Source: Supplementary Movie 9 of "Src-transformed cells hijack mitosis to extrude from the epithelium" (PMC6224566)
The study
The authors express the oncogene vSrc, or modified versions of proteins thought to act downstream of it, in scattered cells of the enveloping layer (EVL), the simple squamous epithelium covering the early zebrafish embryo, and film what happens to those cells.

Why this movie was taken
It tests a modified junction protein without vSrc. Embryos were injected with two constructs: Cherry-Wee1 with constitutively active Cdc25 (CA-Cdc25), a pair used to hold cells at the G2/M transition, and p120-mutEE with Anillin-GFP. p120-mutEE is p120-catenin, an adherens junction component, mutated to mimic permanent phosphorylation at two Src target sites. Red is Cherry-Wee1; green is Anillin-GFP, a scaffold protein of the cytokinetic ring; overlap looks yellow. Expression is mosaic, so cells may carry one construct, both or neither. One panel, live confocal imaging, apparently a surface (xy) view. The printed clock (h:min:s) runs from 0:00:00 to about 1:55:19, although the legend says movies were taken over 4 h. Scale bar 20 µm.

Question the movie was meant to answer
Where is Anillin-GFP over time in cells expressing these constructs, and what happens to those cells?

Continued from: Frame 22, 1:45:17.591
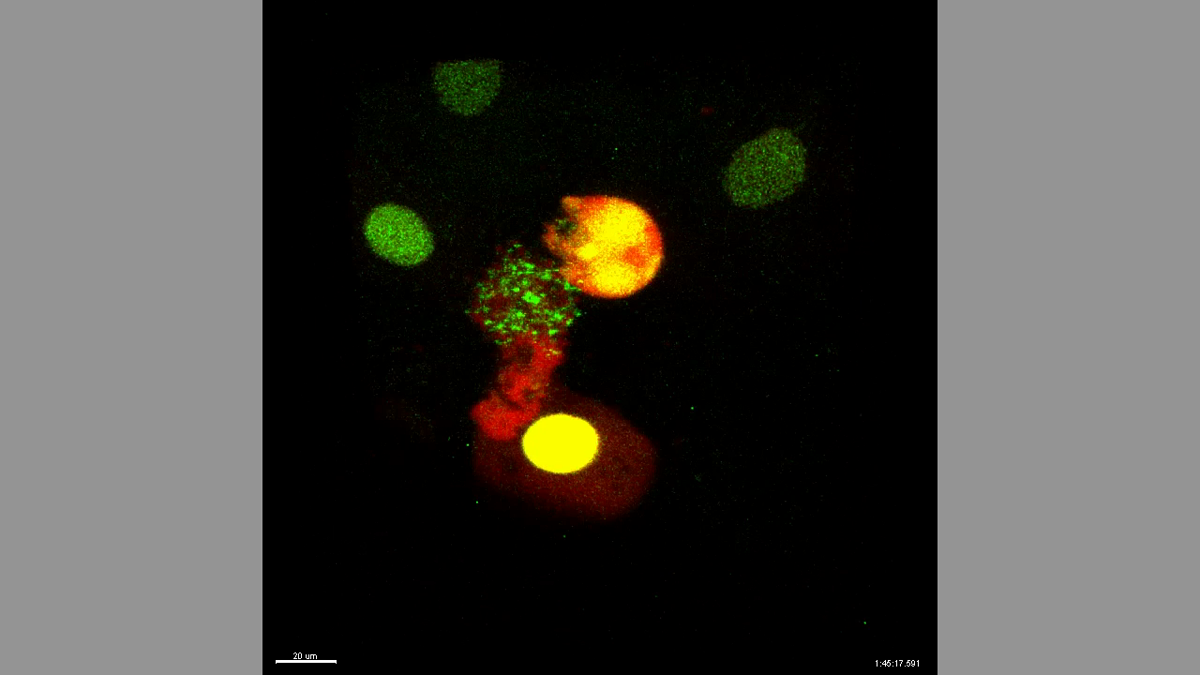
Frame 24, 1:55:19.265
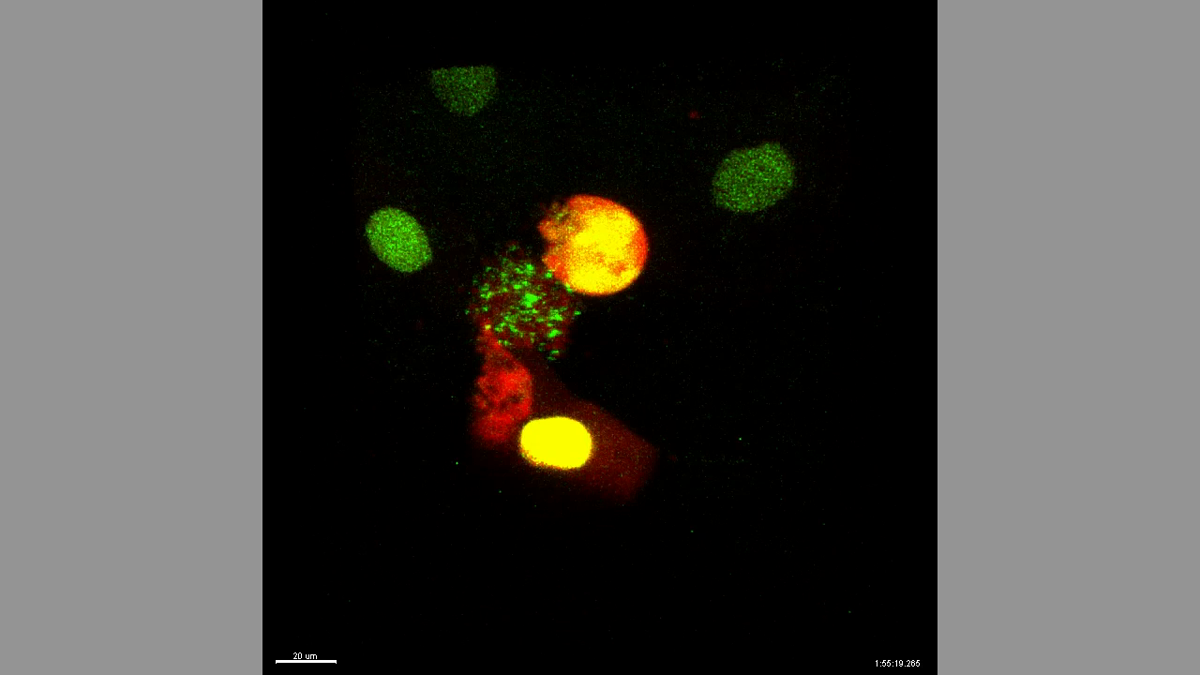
The larger cell's remnants persist without recovery as the movie ends. Its anillin-bearing patch stops spreading at about 37 µm across its longest span. About two dozen bright clumps persist while the signal between them fades, as expected if anillin is aggregating on a cortex no longer under tension. The nuclear-content lobe stays round and frayed on one side, its anillin still in broad patches. Half an hour after the nucleus spilled there is no furrow, which again argues against division. The anillin-poor column slides to the patch's edge and hangs by a tapered neck, perhaps close to detaching.

The smaller cell keeps losing ground. Its far side recedes by another 10 µm or so and fades gradually, while its cytoplasm narrows and turns angular toward the patch and its intact nucleus flattens further. Without an anillin ring, it is probably being drawn into the gap or tilting out of the imaged depth; the gradual fading favours tilting.

Neighbours keep anillin nuclear. One of them showed weak nuclear Wee1 earlier in the movie, so low doses of both constructs do not suffice. Of the two strongly double-expressing cells only one constricted, and complete extrusion is not shown.

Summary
The enveloping layer is a sheet of flat cells whose junctions anchor contractile actomyosin. Anillin usually stays in the interphase nucleus and moves to the cortex at mitosis. Two adjoining cells carrying both constructs stay in interphase for about an hour, with Anillin-GFP and Cherry-Wee1 sealed in nuclei that enlarge slightly. Faint anillin on their shared border strengthens between 0:15 and 0:40, then fluctuates. The larger cell's nucleus is dented by 0:50. By 1:05 this cell narrows and anillin forms broken lines along its margins while the nucleus remains closed. Over the next 15 minutes the anillin outline shrinks to a ring about 20 µm across, probably pulled by actomyosin, and cytoplasm and nucleus are displaced into lobes outside it. The crumpled nucleus begins to leak by 1:20 and has spilled by 1:25. The ring then relaxes into a patch that spreads to about 37 µm and breaks into clumps by 1:55, with little change in its total anillin. The larger cell is probably dying. The smaller cell is stretched toward the ring, keeps an intact nucleus, and shrinks or tilts out of view from 1:40.

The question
The movie answers this partly. Anillin is mainly nuclear in both double-expressing cells from 0:00 to 0:50, with a weak junctional line between them. It then lines the larger cell's margin at 1:05 and forms a closing ring at 1:10 to 1:20, mostly before nuclear contents spill. That cell constricts, forms lobes and degenerates (1:25 to 1:55), which fits failed or incomplete extrusion. Its partner keeps anillin nuclear and never forms a ring. So do neighbours with little or no Wee1. The sequence resembles the paper's vSrc cell, where anillin closes in from the outline around a sealed nucleus. It differs from the paper's normal EVL mitosis, where anillin first disperses from the nucleus and then forms a band across the middle. The authors' reply to reviewers says p120-mutFF does not stably recruit anillin to the cortex while p120-mutEE does, but this movie has no such control. One responding cell and no depth view cannot show that p120-mutEE caused this, that the G2/M hold was required, or that the cell left the sheet.

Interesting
First, anillin reaches the cortex before the nucleus visibly opens. A cytoplasmic pool or slow export could supply it, separating cortical recruitment from envelope breakdown. Anillin co-precipitates with p120 in cultured mammalian cells [PMC5192218], so direct capture is possible, but extra anillin alone reorganises surface actomyosin in frog epithelium [PMC6424563]. I am fairly confident of the order, not the source. Photoconverting nuclear anillin would trace it.

Second, the larger nucleus is dented, then falls from about 925 to 450 µm² in projection between 0:55 and 1:15 as the cell constricts, and spills only afterwards. Squeezing might rupture it, though mitotic breakdown or death remains possible; confidence is low to moderate. Lamin, histone and caspase reporters, with myosin inhibition, could separate these.

Third, only the cell with the larger nucleus and stronger cytoplasmic Wee1 constricts, although its partner's nuclear signal is at least as bright at the start. Cell-cycle state, ploidy or unseen p120-mutEE dose could set a threshold. This is speculative, from two cells. Tagged p120-mutEE, a cell-cycle reporter and DNA measurement across many cells, with wild-type p120 as control, would test it.

